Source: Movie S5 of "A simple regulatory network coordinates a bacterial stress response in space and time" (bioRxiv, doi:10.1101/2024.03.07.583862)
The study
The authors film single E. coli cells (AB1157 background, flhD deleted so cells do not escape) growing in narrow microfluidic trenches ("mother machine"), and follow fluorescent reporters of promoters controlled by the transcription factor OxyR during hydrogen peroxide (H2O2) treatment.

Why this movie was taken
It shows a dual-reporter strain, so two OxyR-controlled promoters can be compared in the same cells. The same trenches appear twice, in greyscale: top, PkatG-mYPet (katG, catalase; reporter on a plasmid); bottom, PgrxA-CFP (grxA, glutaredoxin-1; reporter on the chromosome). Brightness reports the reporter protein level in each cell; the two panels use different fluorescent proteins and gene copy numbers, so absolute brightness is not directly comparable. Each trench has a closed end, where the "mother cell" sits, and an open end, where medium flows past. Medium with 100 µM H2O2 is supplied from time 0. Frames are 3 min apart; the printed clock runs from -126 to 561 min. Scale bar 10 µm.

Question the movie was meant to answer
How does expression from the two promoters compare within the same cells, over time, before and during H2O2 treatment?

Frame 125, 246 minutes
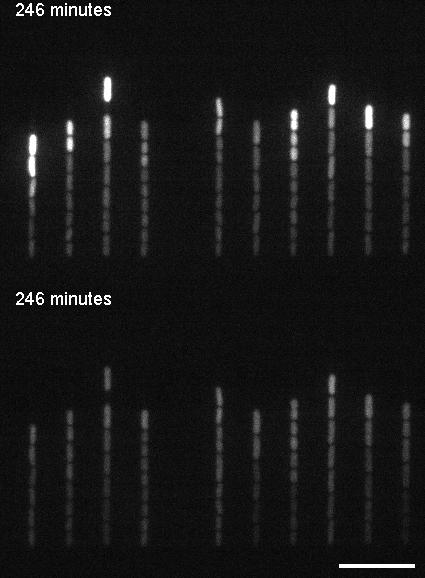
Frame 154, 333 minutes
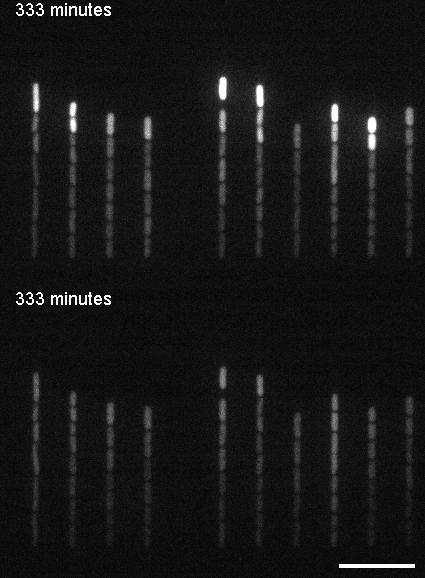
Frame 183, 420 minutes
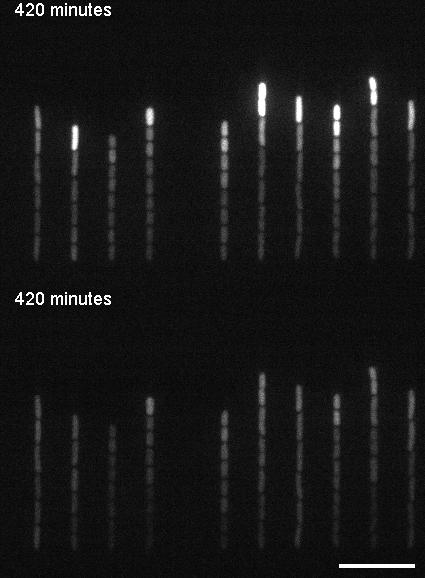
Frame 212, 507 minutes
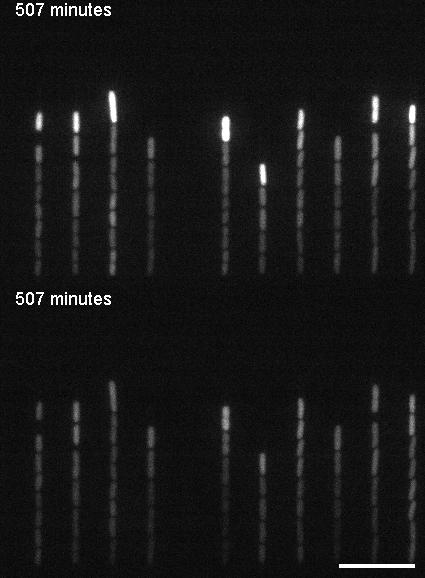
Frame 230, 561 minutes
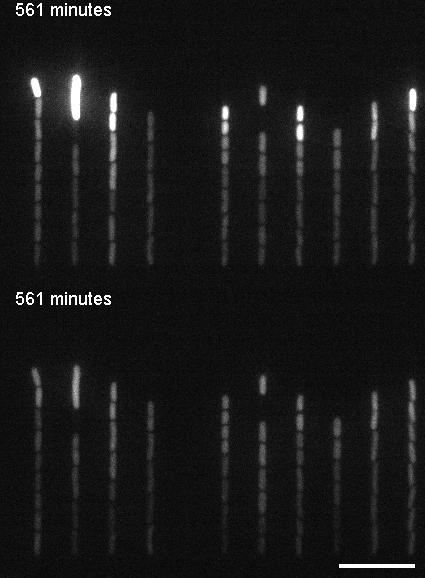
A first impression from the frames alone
Several cells induce katG together before the inner one is itself exposed. Seen: after a loss at about 486 min, the outer few cells, only moderate at 492, rise together by 498-501. When the outermost then leave, a cell from the inner edge of the bright zone faces the medium at 507 already saturated, and its PgrxA-CFP also rises. Inference: thinning the shield lets H2O2 penetrate several cells deep, so removing siblings acts beyond the cell left outermost. The 363-378 min pulse in the same trench looks similar. Direct exposure alone does not explain it.

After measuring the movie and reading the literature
Losing outer neighbours switches on shielded cells together
When the outermost bacteria are swept out of a peroxide-exposed trench, the next few cells often switch on their catalase gene together, including cells still covered by others (in 19 of 66 losses followed, a cell with at least two others outside it doubled its signal), which fits the shielding between neighbours this group had already published.

What cannot be shown comes first. Peroxide was not imaged and no cell was removed on purpose, so the cause is inferred. That peroxide reaches deeper than usual is not established. Nor does the effect extend to other reporters: in 0 of 3 other movies did shielded cells double after a loss, and hemH, also pulsatile, speeds up only in the outermost cell. No other movie carries katG.

In a narrow trench each E. coli cell destroys some of the peroxide entering from the mouth and shelters those behind. The first reader saw several cells switch on katG together after outer cells left, one of them still covered. That is real. Two bright cells leave by 486 min; the new outermost cell A and the cell behind it, B, brighten in step over 12 min. B divides, and its inner daughter is bright and clipped by 498-504 min, before the two outside it leave at 507. B's summed katG signal grows 3.4-fold and its grxA signal 1.7-fold while its length grows 1.25-fold, so this is new synthesis. At 363-375 min four cells from two sister pairs do the same.

It is also ordinary in this movie. After isolated losses katG accelerates in 102 of 124 new outermost cells, 78 of 112 second-place and 96 of 138 third-place cells, with positive medians in 10, 10 and 9 of 10 trenches. A cell with at least two others outside it doubled in 19 of 66 losses. Losing two cells accelerates the second-place cell more than losing one in 7 of 9 testable trenches. At a fixed position activity rises, then fades within about 30 min.

Several results cut against a neat story. About 30% of second- and third-place cells did not accelerate; the fourth did not differ from chance, yet the fifth rose slightly. grxA-CFP in the same cells shows almost no loss effect. A and B are sisters, but over all losses related neighbours matched no better than unrelated ones. The idea that an unadapted front cell shields badly has support at second place only, and none at third.

The source paper gives the averages: pulsatile genes fire in few outer cells and fall with barrier number (Fig 7); Fig 6 treats this strain but not individual losses. The group's 2023 paper, PMC10935545, had shown that grxA in sheltered mother cells follows changes in barrier number within about 4.5 min and traced it to scavenging. What is left as new is katG, aligned to single losses and resolved by position, in one field of view.

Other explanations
1. Inherited reporter without new synthesis: rejected for the main event (B's YFP 3.4x, CFP 1.7x, length 1.25x).
2. B2 exposed before brightening: rejected.
3. Sisters sharing an inherited sensitive state: A and B are sisters born about 414 min, and grxA-CFP already stepped about 2x between A/B and C/D. Tested over losses: adjacent related cells (<=78 min) did not match each other better than unrelated ones (|log2 fold difference| 0.33 n=69 vs 0.45 n=19, p=0.18 at ranks 0-1; 0.33 n=55 vs 0.37 n=33, p=1.0 at ranks 1-2). Now about 20% as a contributor to this event's sharp edge; the groups are small.
4. Poorly adapted new front cell shields badly: about 20%. Rank-1 activity is lower when rank-0 katG is high (-4.4 per 100 YFP, trench bootstrap -5.9 to -2.6), but rank 2 shows no such effect (+1.5, -0.1 to 2.9) and the unadjusted rank-1 correlation is nil (rho -0.05, p=0.16). Activity is also not highest immediately after the loss (slope with time since loss positive at ranks 0-4), though reporter delay could hide that.
5. Slower dilution or more plasmid copies: cannot make 3.4x total signal in 12 min alone; may amplify, and could explain why chromosomal grxA responds less.
6. Halo or clipping: halo too small. Clipping does compress outer cells and so makes inner and outer look more equal.

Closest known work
PMC10935545 (Cell Reports 2023, opened): same device, group and dose. PgrxA in mother cells is anticorrelated with barrier-cell number, barrier changes lead by 4.5 ± 1.5 min, and OxyR is said to respond to division or disappearance of barrier cells; ~32% H2O2 drop per cell; cells behind ΔoxyR cells respond more; the outer sister diverges upward from the inner. Same: losing neighbours raises the response of cells still shielded. Left as new: katG rather than grxA, single losses, and resolution by position from the mouth.
PMC7617757 (published version of the source; opened in passages): as the preprint.
PMC10447567 and PMC12051229: search abstracts only, not opened; biofilm catalase model and membrane barrier review, no single-cell loss-triggered response in the abstract.

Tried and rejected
- Inherited reporter, prior exposure, halo, duplicated frames: rejected for the main event.
- grxA-CFP as a general loss reporter: no consistent effect; CFP rises in the main event but mostly reflects steady drift up the gradient.
- No-loss steps as control: biased to the falling phase; before/after in the same cells used instead.
- Lineage as the cause of the sharp edge: no detectable sister effect over losses.
- Deeper penetration: not separable from a timed response at fixed rank.
- Sharing by pulsatile genes in general: hemH did not show it.
- Limits: my order-based tracking uses the reporter image, not the paper's mKate2 masks; only the two named events were checked by eye.

